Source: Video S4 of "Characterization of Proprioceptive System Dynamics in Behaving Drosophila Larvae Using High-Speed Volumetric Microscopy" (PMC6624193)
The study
The authors use SCAPE, a fast light-sheet method (about 10 volumes per second), to film the shape, position and calcium activity of multidendritic proprioceptive neurons in freely moving Drosophila larvae.

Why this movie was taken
It shows the dendrites of several proprioceptor types as second-instar larvae crawl forward in a water-filled channel. An index card opens four sections: dorsal class I neurons ddaD and ddaE (221-Gal4, CD4-tdGFP); the dorsal cluster, including dmd1 and dbd (GMR10D05-Gal4, membrane GFP), in real time and then 4x slower; and vbd on the ventral side (1129-Gal4, GCaMP6f and tdTomato; which channel is shown is not stated). Grey levels are fluorescence, square-root scaled; here they show shape, not calcium. In the vbd section the large upper panel is probably the ventral view and the lower strip the side view. The gut is autofluorescent. Posterior is left in the matching figures. Clock in seconds; scale bar 100 µm in the vbd section.

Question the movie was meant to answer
How do the dendrites of each proprioceptor type move and change shape as body segments contract and extend during crawling?

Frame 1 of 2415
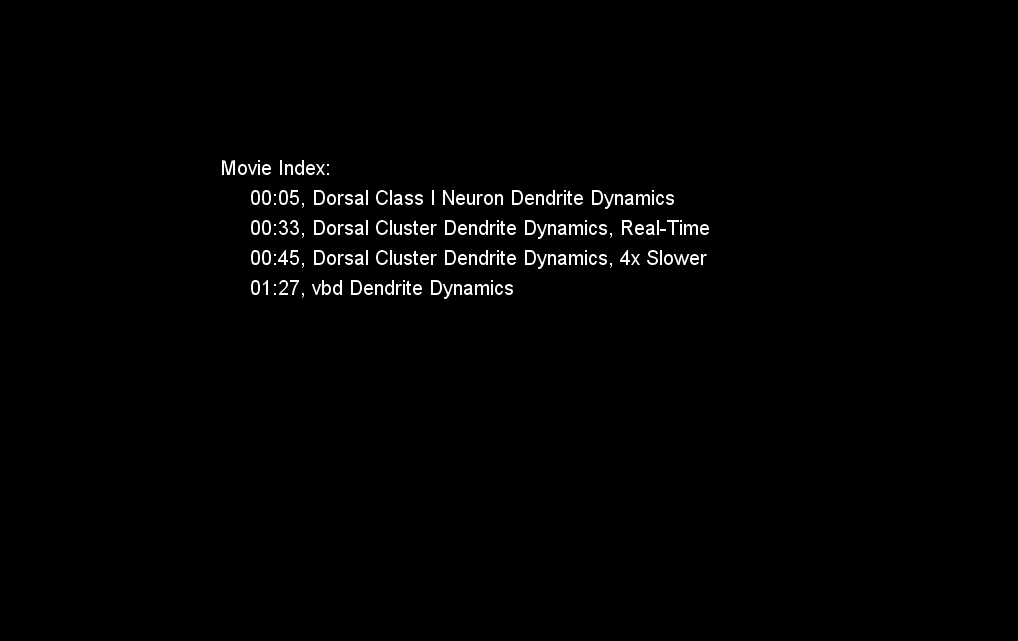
The system is the larva's body-position sense: multidendritic neurons in each segment whose dendrites deform as the body wall moves. During forward crawling, motor circuits drive a wave of muscle contraction from tail to head, so each segment shortens and then re-extends. From other work, ddaD and ddaE spread comb-like class I arbors under the dorsal epidermis, ddaD mainly toward the anterior and ddaE toward the posterior. The bipolar neurons dbd and vbd run lengthwise in the dorsal and ventral body wall, while dmd1 reaches into a more internal position. Bending or stretch of these dendrites is thought to open mechanosensitive channels such as TMC and NompC, and their axons report to the ventral nerve cord, where feedback helps the wave pass promptly to the next segment.

Because the cells differ in geometry, one contraction should fold some dendrites and stretch others, probably letting the population encode different phases of the stride. The movie tests the mechanical half of that idea, following membrane shape rather than firing.

No larva is visible yet: the frame holds only the index card, listing dorsal class I, dorsal cluster at two speeds, and vbd. The resting dendrite shape and crawling phase therefore cannot be judged.

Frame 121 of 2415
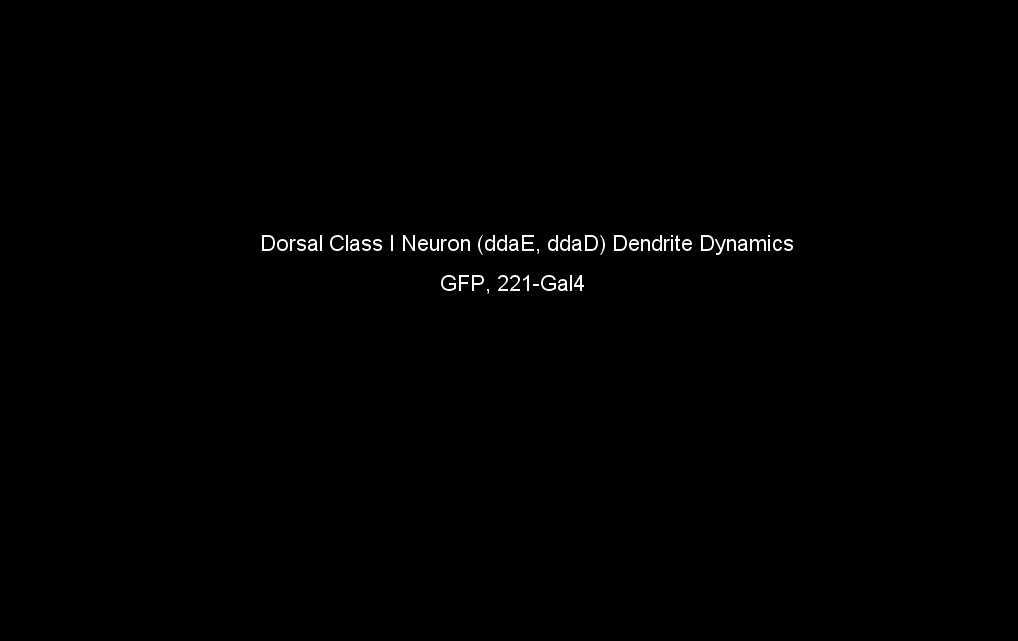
No larva has appeared yet, so nothing has been shown about how the proprioceptors deform; the title card only introduces ddaD and ddaE as the first cells, labelled through 221-Gal4. This driver expresses CD4-tdGFP, a membrane-anchored GFP, so the fine dendrite branches should be outlined along with the cell bodies. A brightness change in this section would not report firing; it would more likely come from membrane folding together or moving in depth.

The two cells make a useful pair because their arbors face opposite ways along the body. If a contraction wave crosses a segment from posterior to anterior, it should probably reach ddaE's posterior branches before ddaD's anterior ones, folding the two combs in sequence. If both arbors instead shorten together, the segment is contracting nearly as one unit.

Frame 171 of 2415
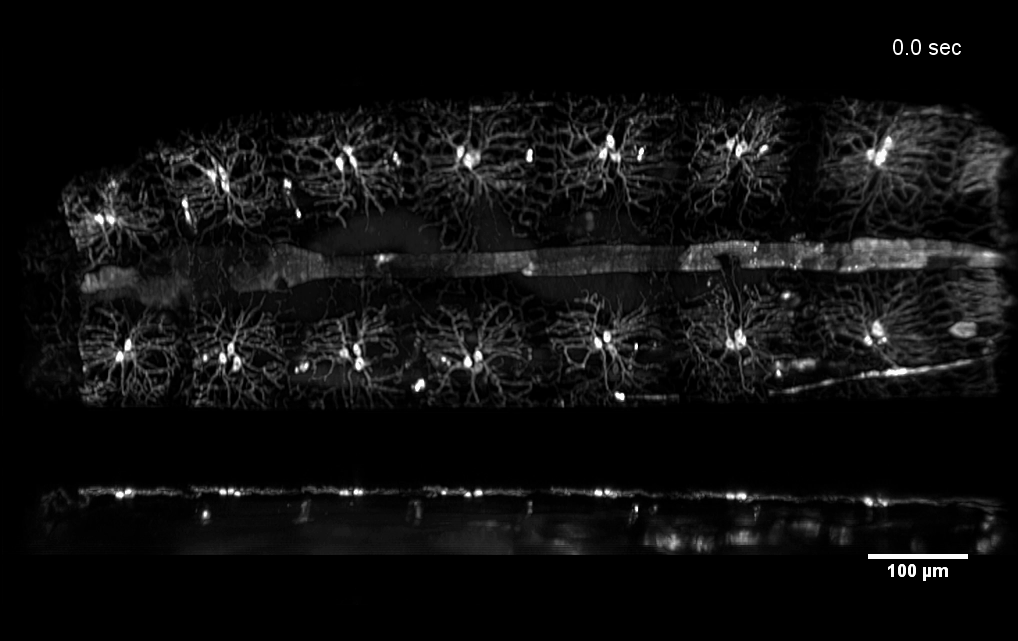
The larva's dorsal body-position sense is now laid out at the start of the recording (0.0 s), with paired neuron clusters repeating in about seven segments on either side of the midline. Most arbors are fanned out toward both ends of their segment, the posture expected of ddaD and ddaE when the body wall is extended. Side on, dendrites and cell bodies lie in one thin layer at the surface, so muscle shortening below should readily fold them.

My earlier focus on two cells was too narrow: many clusters show about three bright cell bodies and branches in all directions. In other work 221-Gal4 also labels class IV ddaC weakly, which probably adds some of these branches.

Clusters sit closer together toward the presumed tail, roughly 100 versus 135 µm. That could be a wave starting or simply smaller tail segments; one time point cannot decide. The midline tube is probably the dorsal vessel, though autofluorescent gut is possible.

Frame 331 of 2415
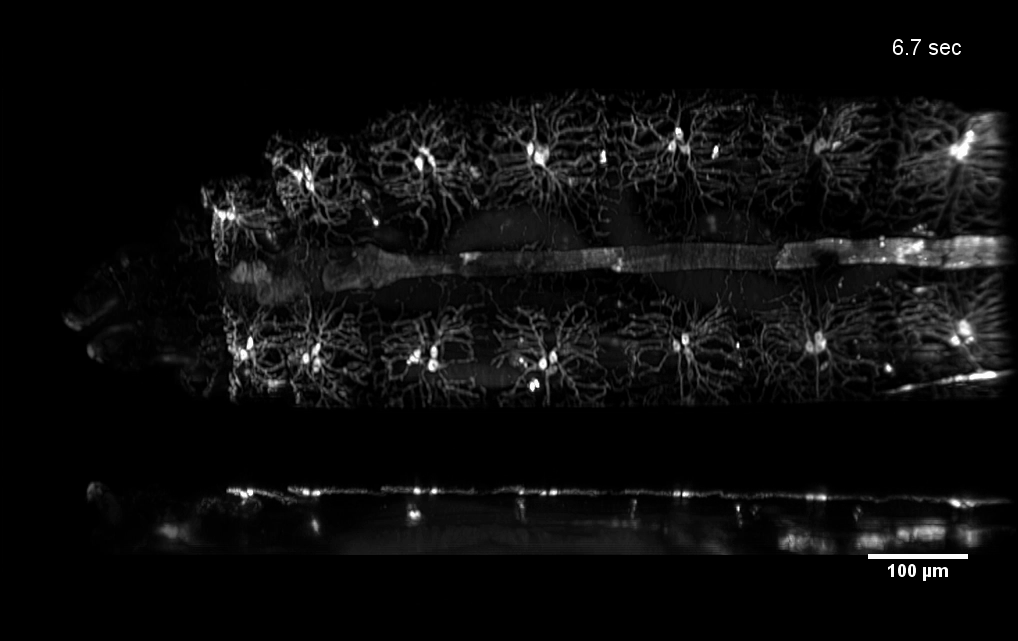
The larva has completed one forward stride: a contraction wave ran from tail to head, folding each pair of dorsal clusters in turn, and another is now starting. The rearmost arbors were squeezed at 1.1 s, the second and third pairs at 2.3 s, mid-body pairs at 3.4 s and the sixth at 4.4 s, roughly 0.6 to 0.7 s per segment. By 5.7 s all had fanned out again further forward, and at 6.7 s the tail arbors are crowded once more.

Contraction turns each broad fan into a narrow crosswise band, which reopens as the wave passes. At 4.4 s, the most anterior clusters had crumpled posterior branches while their anterior ones were still spread, supporting the idea that ddaE folds before ddaD. Such folding probably gates the dendritic channels, but firing is not measured here.

Tail clusters stayed closer together even when extended at 5.7 s, so their earlier spacing mostly reflects smaller segments.

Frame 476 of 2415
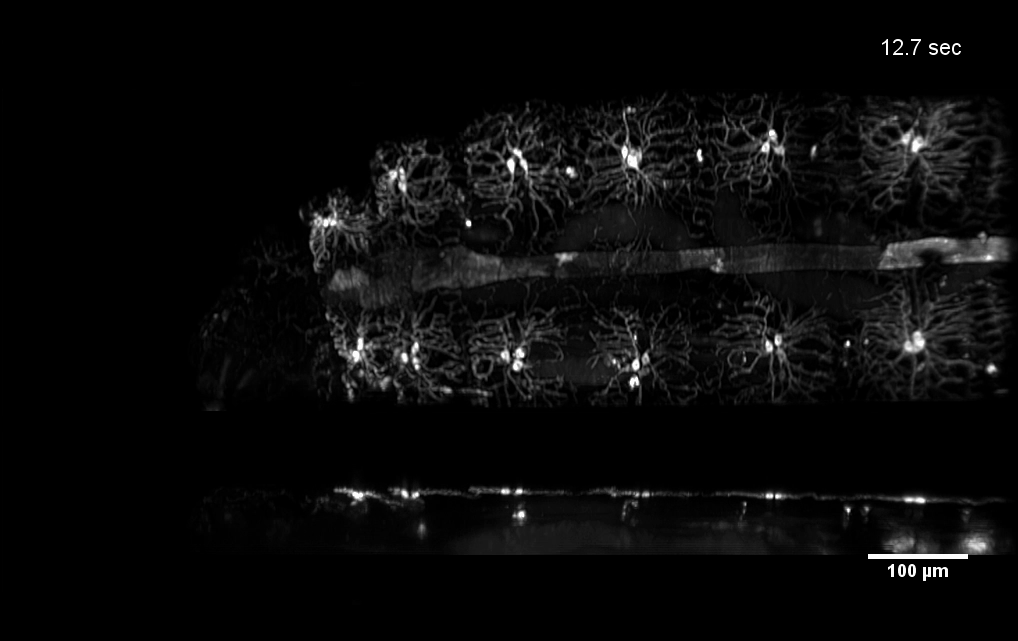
The larva finishes its second stride and starts a third, so class I folding repeats with the crawl cycle. After the tail arbors squeezed at 6.7 s, folding reached the second pair at 7.7 s, the third and fourth at 8.8 s (one cluster spacing fell from about 110 to 45 µm) and the fifth by 9.6 s. Each arbor reopened behind the wave and then held its new place. The tail is squeezed again at 12.7 s, giving a stride of roughly 90 µm in 6 s.

In the rearmost clusters at 12.7 s, posterior branches are crumpled while anterior ones still spread, again suggesting ddaE bends before ddaD.

The midline tube steps forward twice per stride: its rear sections move with the wall as the wave passes, then between 10.7 and 11.9 s it advances a further 40 µm at mid-body and 80 µm near the front while mid-body neurons hold still. Deeper tissue slides back about 60 µm while the wave crosses, then forward about 190 µm by 12.1 s. That back-and-forth motion is probably the gut, and fits the piston phase described for larvae, in which head and tail move together (PMC9199175). The tube itself could be a dorsal vessel loosely tied to the wall, or hindgut.

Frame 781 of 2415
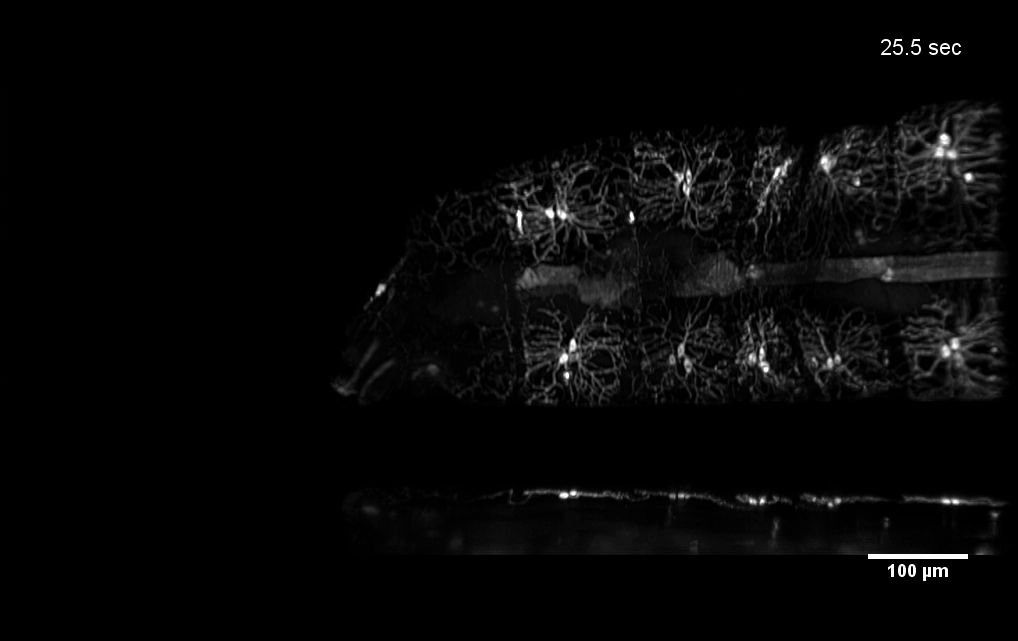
The larva keeps crawling, finishing two more strides and starting a fifth, so class I folding is a repeatable signature of the contraction wave. The tail arbors squeeze at 12.7 and again at 23.4 s with one full stride between, giving about 5.4 s and 95–100 µm per stride, and all visible arbors reopen between waves (16.9 and 21.3 s).

By 25.5 s the third pair has collapsed to crosswise bands and the fourth is crowded, while the rearmost pair has already fanned out. At 23.4 s the tail neurons again had crumpled posterior branches beside straight anterior ones, consistent with ddaE bending before ddaD. The dendrite layer also dips near segment borders side on, so the wall probably creases there.

The deep viscera keep their own rhythm. They surge forward about 180–190 µm as the tail is drawn up (roughly 16.3–18.0 and 22.2–23.8 s), while mid-body neurons hold still, then slide back about 60 µm as the wave crosses mid-body. The rear end of the midline tube also moves before the tail neurons, but it lies behind them, so the wave simply reaches it first. The viscera are therefore better evidence for pistoning, with the tail probably pushing or pulling them forward.

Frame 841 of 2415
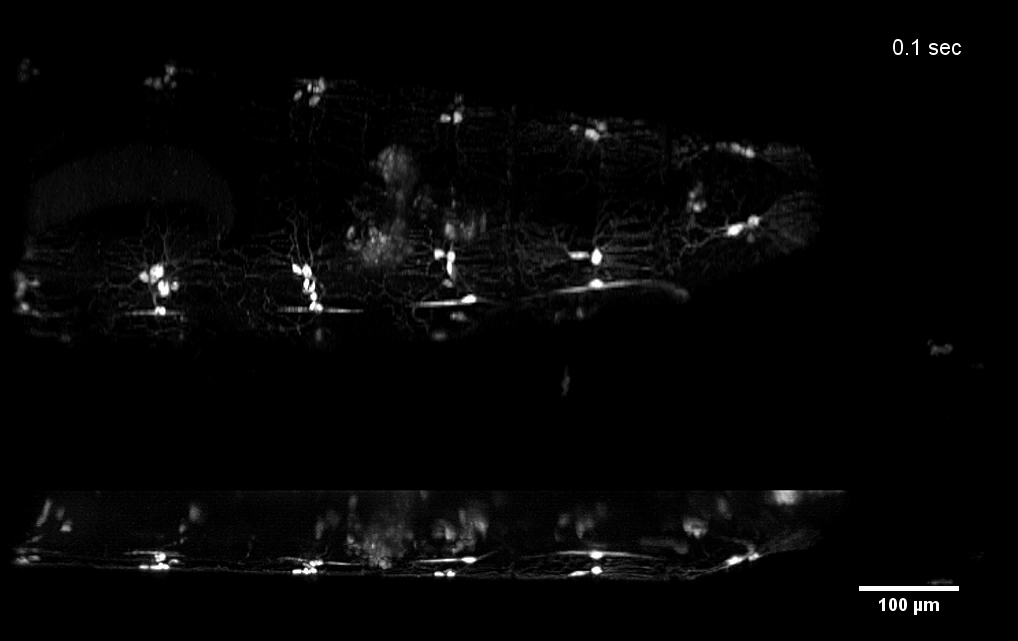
The larva now shows a layered set of position sensors, because 10D05-Gal4 adds dbd and dmd1 to ddaD and ddaE. This is a new recording at 0.1 s, so the earlier wave was not followed to its end. Clusters are evenly spaced, about 145 µm apart, and their comb branches run out straight along the body, so the visible segments look extended, though one time point cannot show whether a wave is still leaving the head end.

The bright lengthwise rods beside each cluster are most likely dbd, whose two dendrites run in line with the body axis. Side on, they lie inside the thin class I layer, about 7–8 µm at mid-body and 12–17 µm toward the head. They should therefore shorten or buckle along their length as a segment contracts, while the combs fold in the wall. The rod nearest the tapered, presumed head end spans about 150 µm, longer than the others, perhaps from greater stretch or simply fuller visibility. Deeper bright patches could include dmd1, but gut autofluorescence makes that uncertain until they move.

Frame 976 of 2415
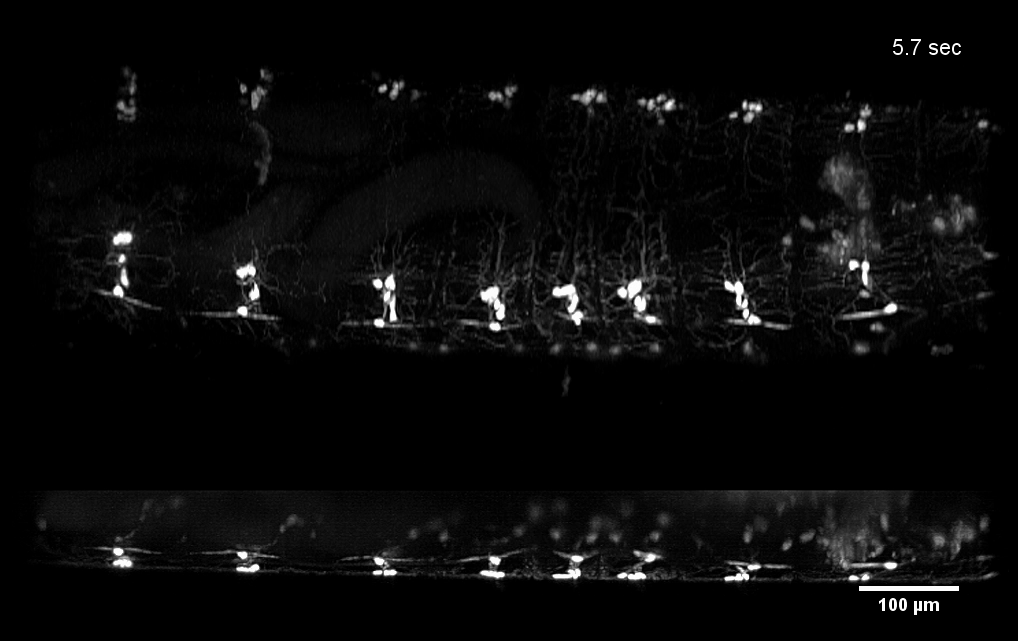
The larva crawls in fast strides: contraction squeezes the tail at about 1.1, 3.0 and 4.6 s, crowding the front clusters at 1.9 s, forward mid-body at 3.8 s and mid-body at 5.7 s. That is about 1.7 s per stride and 0.2 s per segment, roughly three times faster than the first animal.

Contraction deforms each cell type differently at the same moment. In the three squeezed segments now, class I combs are pressed into narrow crosswise bands, while the dbd rods shorten to roughly half their extended length, with little clear buckling. Side on, thin processes slope inward from extended clusters to deeper spots that travel with them, so these are probably dmd1 rather than gut. Such processes would sense wall-to-interior geometry; they are hard to trace where segments are squeezed.

Visceral pistoning gains strong support, and it runs both ways. Between 3.8 and 4.6 s the deep bright tissue near the head jumped forward about 300 µm while mid-body neurons barely moved, after sliding back about 110 µm from 2.7 s. The gut loop likewise slid back about 140 µm between 2.6 and 3.5 s and about 170 µm between 4.8 and 5.7 s.

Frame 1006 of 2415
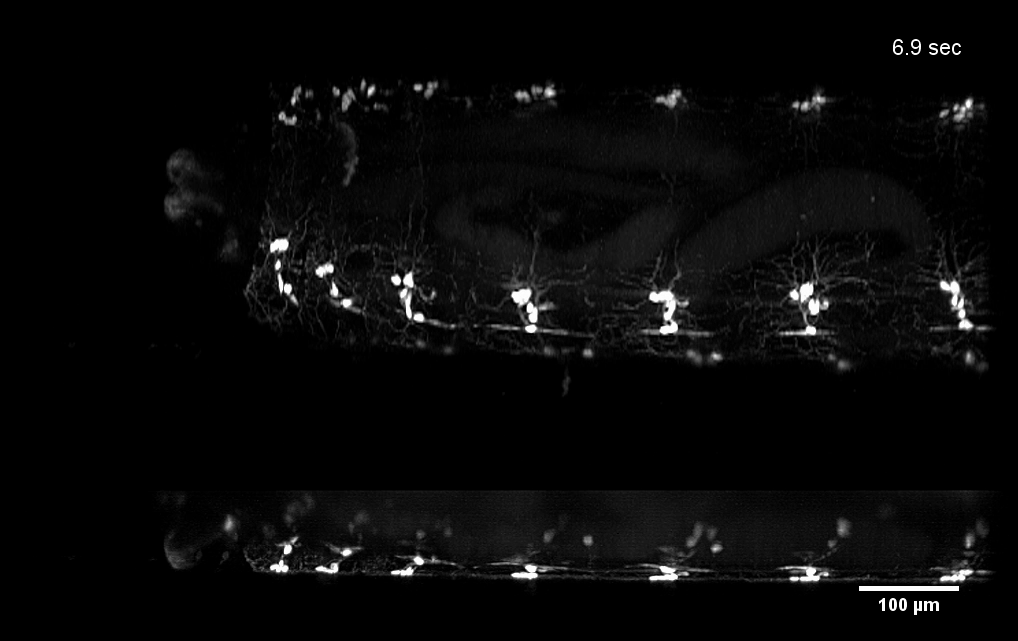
The larva completes one contraction wave and launches the next. The squeeze moves about one segment every 0.2 s toward the head and leaves the front of view by about 6.3–6.5 s, as mid-body combs fan open again. The tail neurons then surge forward about 160 µm, and spacing between the last two clusters falls from roughly 125 to 50 µm while mid-body neurons hold position, probably anchored to the channel.

Contraction also changes sensor depth: in squeezed mid-body segments the dbd cell body sits about 17 µm inside the class I layer, with steep, V-shaped processes, but only about 6–7 µm when extended. Shortening muscle probably thickens and pushes it inward. At mid-body, dbd depth therefore varies with phase and dbd tilts or bends, whereas front segments hold dbd deeper even when extended. Probable dmd1 processes reappear as long inward slants after release.

The gut loop advances over 100 µm before the rearmost visible neurons move, so terminal segments still outside the view may already be driving it.

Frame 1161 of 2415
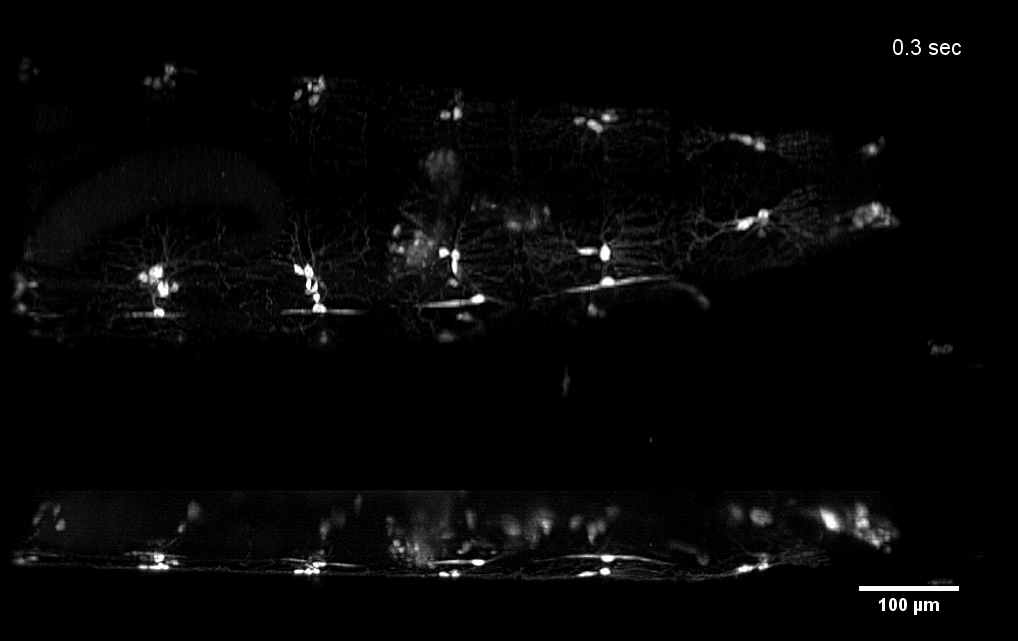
The larva completes another fast stride and carries the next wave into mid-body; the same recording then restarts, four times slower, at the head-end finish of its first wave. From the squeeze at 6.9 s, the wave reached the fifth and sixth visible clusters by 8.0 s and left the front by about 8.2 s. The tail was squeezed again at 9.0 s and the mid-body clusters by 9.8 s, giving about 2.1 s and 200 µm per stride.

In the restarted clock (0.0–0.3 s), the front two clusters advance 30–45 µm and the head tip about 65 µm, while mid-body neurons stay fixed, so the last segments are extending against an anchored body. The gut loop already slides forward about 75 µm, probably because the next tail contraction has begun out of view.

dbd depth depends on the segment as well as the phase. At 8.0 s the reopened rear segments hold dbd about 16–18 µm deep and keep it there with their spacing steady, and the extended front segments at 0.1–0.3 s hold it at 12–17 µm, whereas extended mid-body segments hold it at 7–8 µm. In a mid-body segment at 8.0–8.2 s, dbd flattens from about 13 to 7 µm as the gap ahead of it reopens.

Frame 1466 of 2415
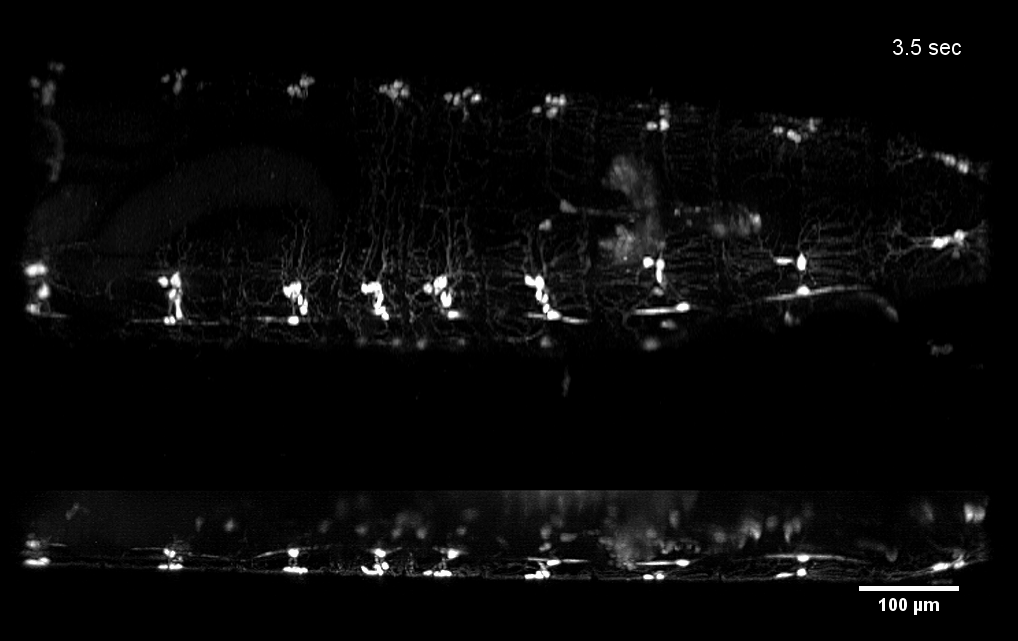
The slow replay covers one full stride and half of the next, and separates wall movement from organ movement; these are the strides already seen at full speed, not new ones. Contraction squeezes the rear clusters at 1.3 s (spacing about 70 µm versus 150) and the front ones at 1.8 s, roughly 0.2 s per segment. By 2.4 s all visible combs have fanned open about 200 µm further on. A second wave enters at about 2.8 s and reaches mid-body by 3.5 s, where dbd rods are short and their cell bodies sit about 16–20 µm inside the class I layer, against 7–9 µm in extended mid-body segments and 14–15 µm in extended front ones.

The viscera move out of step with the wall. Deep bright tissue near the front slides back about 85 µm from 0.6 to 1.5 s while the front wall hardly moves, then jumps nearly 300 µm forward by 2.5 s together with the gut loop, as the front segments contract and reopen. The loop then slides back about 140 µm by 3.5 s; displaced body fluid probably drives this return.

Probable dmd1 processes slant inward and headward in reopened segments at 2.4–2.9 s, but cannot be traced once squeezed. Wall–interior sliding may therefore load dmd1 too.

